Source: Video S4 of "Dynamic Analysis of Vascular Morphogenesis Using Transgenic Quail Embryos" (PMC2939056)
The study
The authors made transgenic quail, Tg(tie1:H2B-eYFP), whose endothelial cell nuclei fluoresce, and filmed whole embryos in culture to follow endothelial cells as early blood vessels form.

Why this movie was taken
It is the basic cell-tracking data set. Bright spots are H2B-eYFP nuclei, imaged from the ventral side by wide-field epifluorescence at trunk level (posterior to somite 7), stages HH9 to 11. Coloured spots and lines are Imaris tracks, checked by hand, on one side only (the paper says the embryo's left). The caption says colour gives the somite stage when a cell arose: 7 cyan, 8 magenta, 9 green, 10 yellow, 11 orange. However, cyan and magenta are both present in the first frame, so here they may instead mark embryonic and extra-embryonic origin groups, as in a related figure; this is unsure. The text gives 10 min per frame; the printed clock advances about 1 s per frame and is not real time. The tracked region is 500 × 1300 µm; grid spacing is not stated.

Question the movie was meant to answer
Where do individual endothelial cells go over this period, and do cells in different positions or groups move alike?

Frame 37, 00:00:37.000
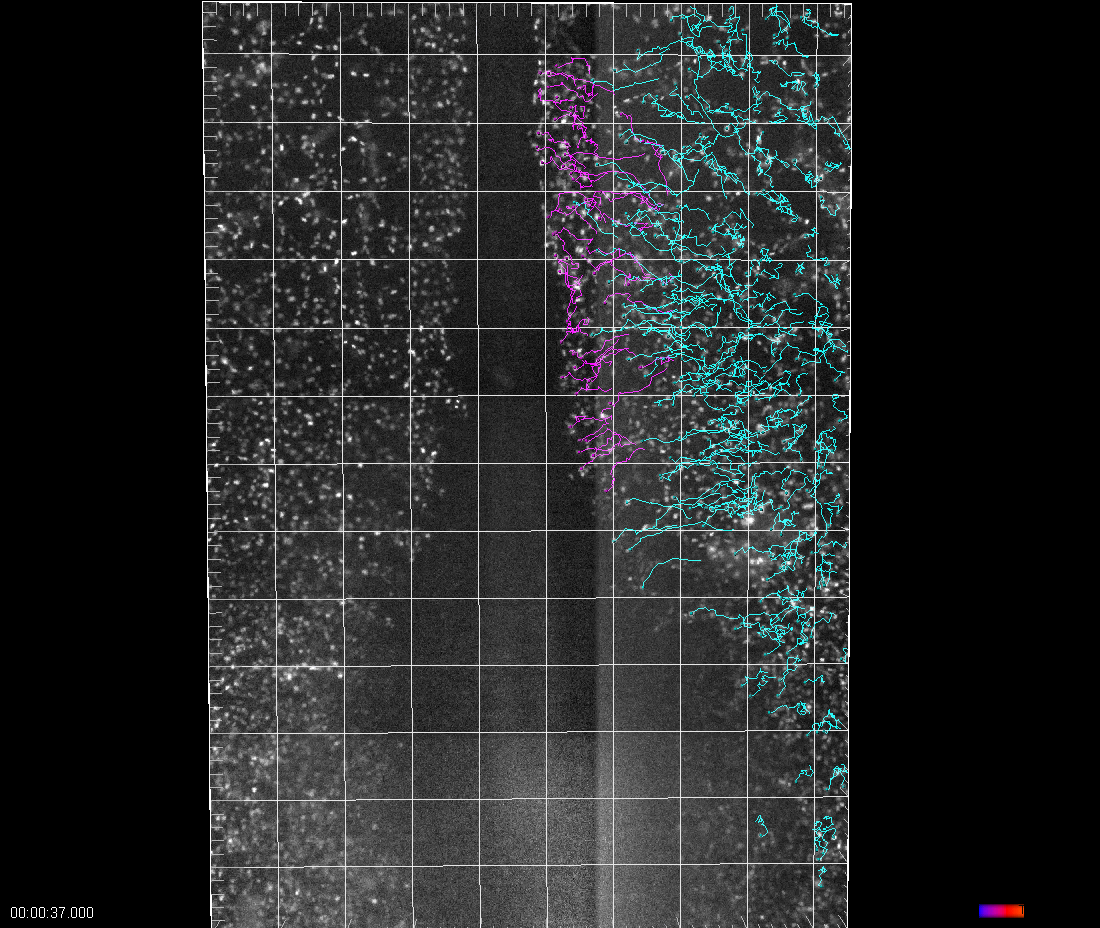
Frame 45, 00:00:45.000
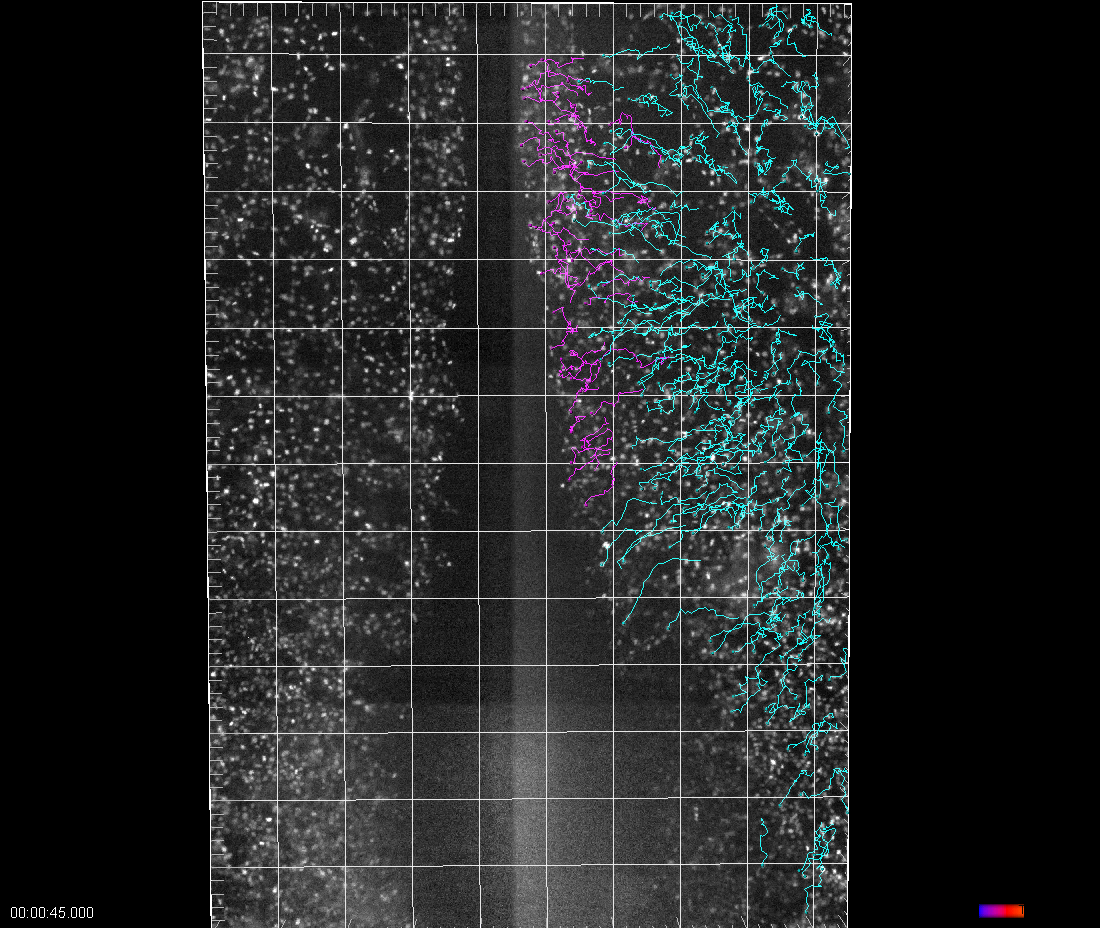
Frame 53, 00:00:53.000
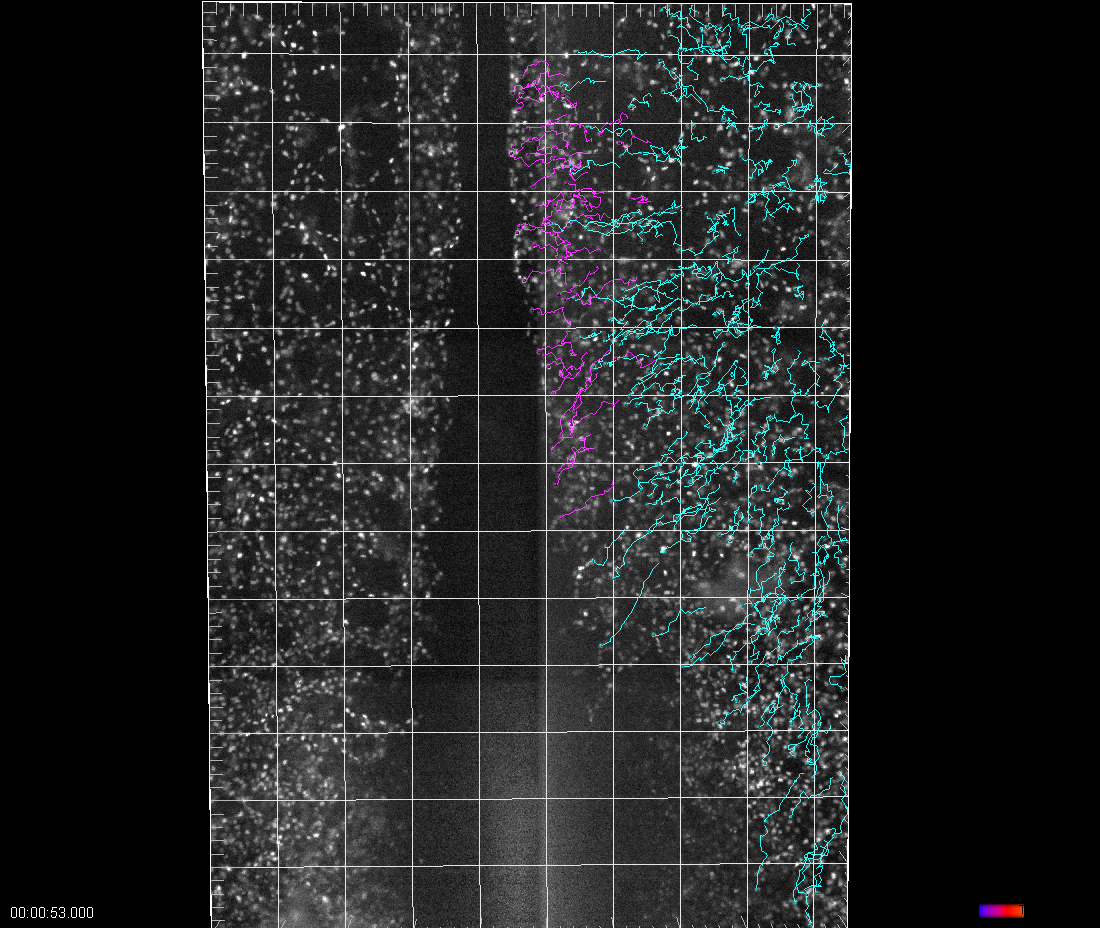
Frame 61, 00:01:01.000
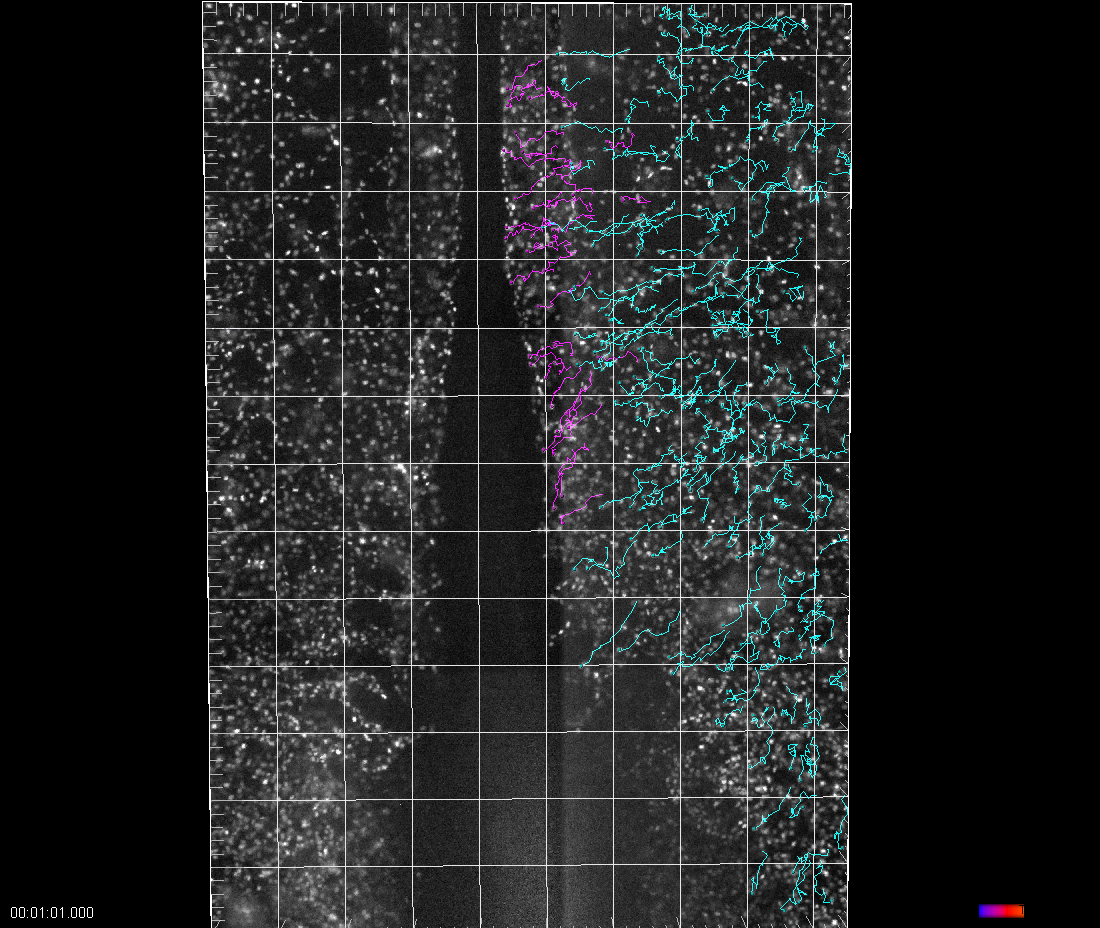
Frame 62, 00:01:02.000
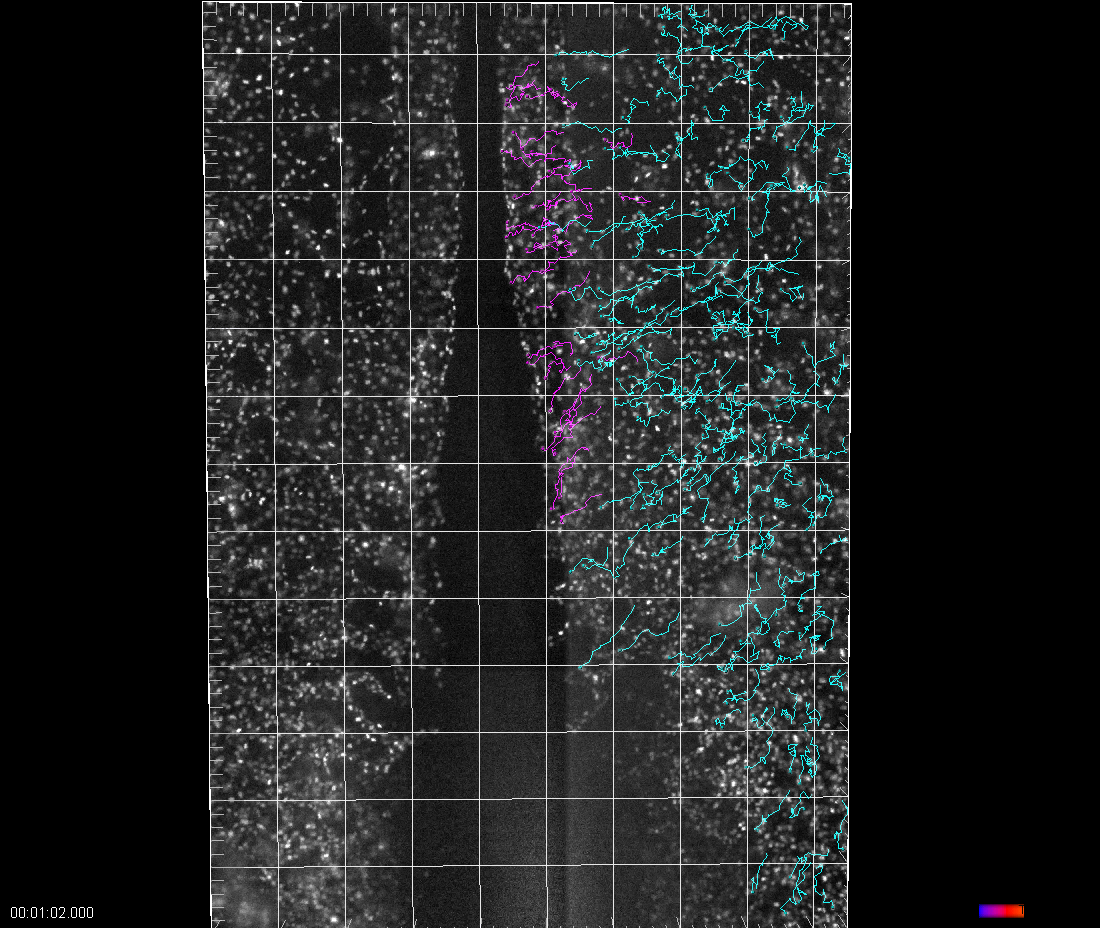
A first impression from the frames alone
The rear aortic front may extend as a thin, faint medial strand separated from the lateral plexus. Seen: a sparse, roughly single-file string of dim, untracked nuclei lies tailward of the runner from about frame 53 and persists to the end. It runs roughly in line with the inner border ahead of it. A nucleus-poor gap separates it from the dense lateral nuclei at the same level. Inference: if the front grew only by lateral cells sweeping inward, the gap should be crossed by bright migrating nuclei. A dim strand on the future aortic line fits angioblasts switching on tie1 in place along a medial cord, or cells extending tailward from that cord. The notes describe the new nuclei only as a filling margin and do not discuss the strand geometry. Dimness could also come from focus.

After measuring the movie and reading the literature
A thin cell string leads the growing aorta
In one flank of one quail embryo, a thin string of faint vessel-cell nuclei really does lie tailward of the forming aorta; none of its 8 nuclei could be traced in from the side, and about 3 may trace back to the front while 5 first become visible within the string.

Does the tail end of the quail dorsal aorta grow by cells sweeping in from the side, by cells pushing tailward, or by cells lighting up in place? The first reader saw a thin faint strand ahead of the front and favoured the last two. I checked one strand in one flank of one embryo.

The test that matters most did not settle it. Of 8 strand nuclei at frame 53, none could be traced through the gap from the side. None reached the front under strict linking, and 3 did under loose linking along one shared path; the other 5 stopped inside the strand zone. So migration from the front is inferred, not shown.

The strand itself is real. It lies medial to a nucleus-poor gap of about 40-60 px, with dense lateral nuclei beyond. At frame 57 the counts, medial to lateral, are 3,2,2 then 0,2,3 then 6,12,10, against at most 3 false spots in an empty area in frames 53-59. Its median signal-to-noise is about 0.5-0.8 of lateral, though some rostral members are as bright. It is visible from about frame 49, and the stated window holds only six distinct images.

By eye, a dim streak leads the front from frame 35 and heads toward the strand, and the later tip moves like the tracked cell behind it. But between frames 47 and 49 a spot appears ahead of the chain. A spot of that brightness injected at frame 47 was found 100 of 100 times, yet nothing was there. Switching on, fast movement, or rising into focus could each explain this. Background noise also fell over this period, and dimmer precursors would often be missed.

In S6 one medial island has strong QH1 but weak YFP at frame 1, across an empty gap; YFP nears lateral levels by frame 3. Its frame-1 YFP is blurred. S3 shows similar segments with bright nuclei. S1 cannot resolve the question. The opposite flank of S4 shows a bright chain joined to the plexus, which counts against a general dim, isolated strand.

The source paper already reports chain migration, self-assembly, segment fusion and recruitment. Its Fig. 3e shows late medial tracks beside a track-poor notch, undiscussed. A review describes avian aortae starting as angioblast cords. I think a chain advancing from the front is the likeliest main cause (about 50%), with in-place brightening of the caudal part next (about 35%). The feature is genuine and mostly ordinary; the origin of its tip cells is open.

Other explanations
1. Reporter switching on in place, in cells already on the line (about 35% as the main cause of the caudal part). For: 5 of 8 nuclei stop in the strand zone and the f49 spot had no equally bright f47 precursor. S6, n=1 island: frame 1 QH1 98th percentile 105 vs 66 lateral, YFP 34 vs 76, 0 spots in the gap; by frame 3 YFP 53 vs 66. Against: fast movement (about 130 µm/h for the f47-f49 jump, if a grid square is 100 µm) or entry into focus could give the same result; S6 frame-1 YFP looks blurred.

2. Lateral cells crossing the gap (about 5%): 0 of 8 backtracks passed through it. Limits: backtracks are short and begin at f43-f50, so earlier crossing is not excluded.

3. Focus or depth as the main cause (about 10%). Against: present in six distinct images; lateral sharpness ratio steady at 0.53-0.57. For: background SD falls from 8.2 (f42) to 3.2 (f52) as mosaic seams shift, which favours late detection; depth unknown. The injection test answers noise, not depth.

4. Passive tissue flow: not separable here, since the tip and its neighbour move alike.

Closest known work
Nearest: PMC2939056 (source, opened). Same movie; reports chain migration, posterior-medial motion, self-assembly and segment fusion, recruitment. Differs: does not describe this strand, its gap or its dimness.
PMC7717972 (opened at passages): review; avian aortae arise at HH8 as bilateral longitudinal angioblast cords that coalesce (citing Poole and Coffin 1989). Same: medial cord before vessel. Differs: no live tie1 onset at the caudal front.
PMC7986287 (opened at passages): mouse Tal1/Flk1 live imaging; cords form along the Tal1-free zone, a gap to the yolk sac widens, migrating cells raise Flk1. Differs: species and reporters.
PMC3667859 (not opened, abstract only): Tie1-YFP quail, circulating cells.
Left as new: only the unproven possibility that tip nuclei brighten in place ahead of the front.

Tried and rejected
First spot detector picked up grid lines; discarded and redone with masking. Automatic seam positions were unstable and unused. S1 too noisy. Drift subtraction impossible without DIC. My first draft relied on a hand-read continuous tip path and called the strand mainly a chain at about 70%; automatic backtracking did not confirm that continuity, so I lowered it to about 50%. Linking is nearest-neighbour with an assumed flow and allows several nuclei to share one ancestor. Random start points in the same zone linked to the front in 11 of 300 cases with the 8-px gate; no chance rate was measured for the 12-px gate, so the 3 of 8 is weak.

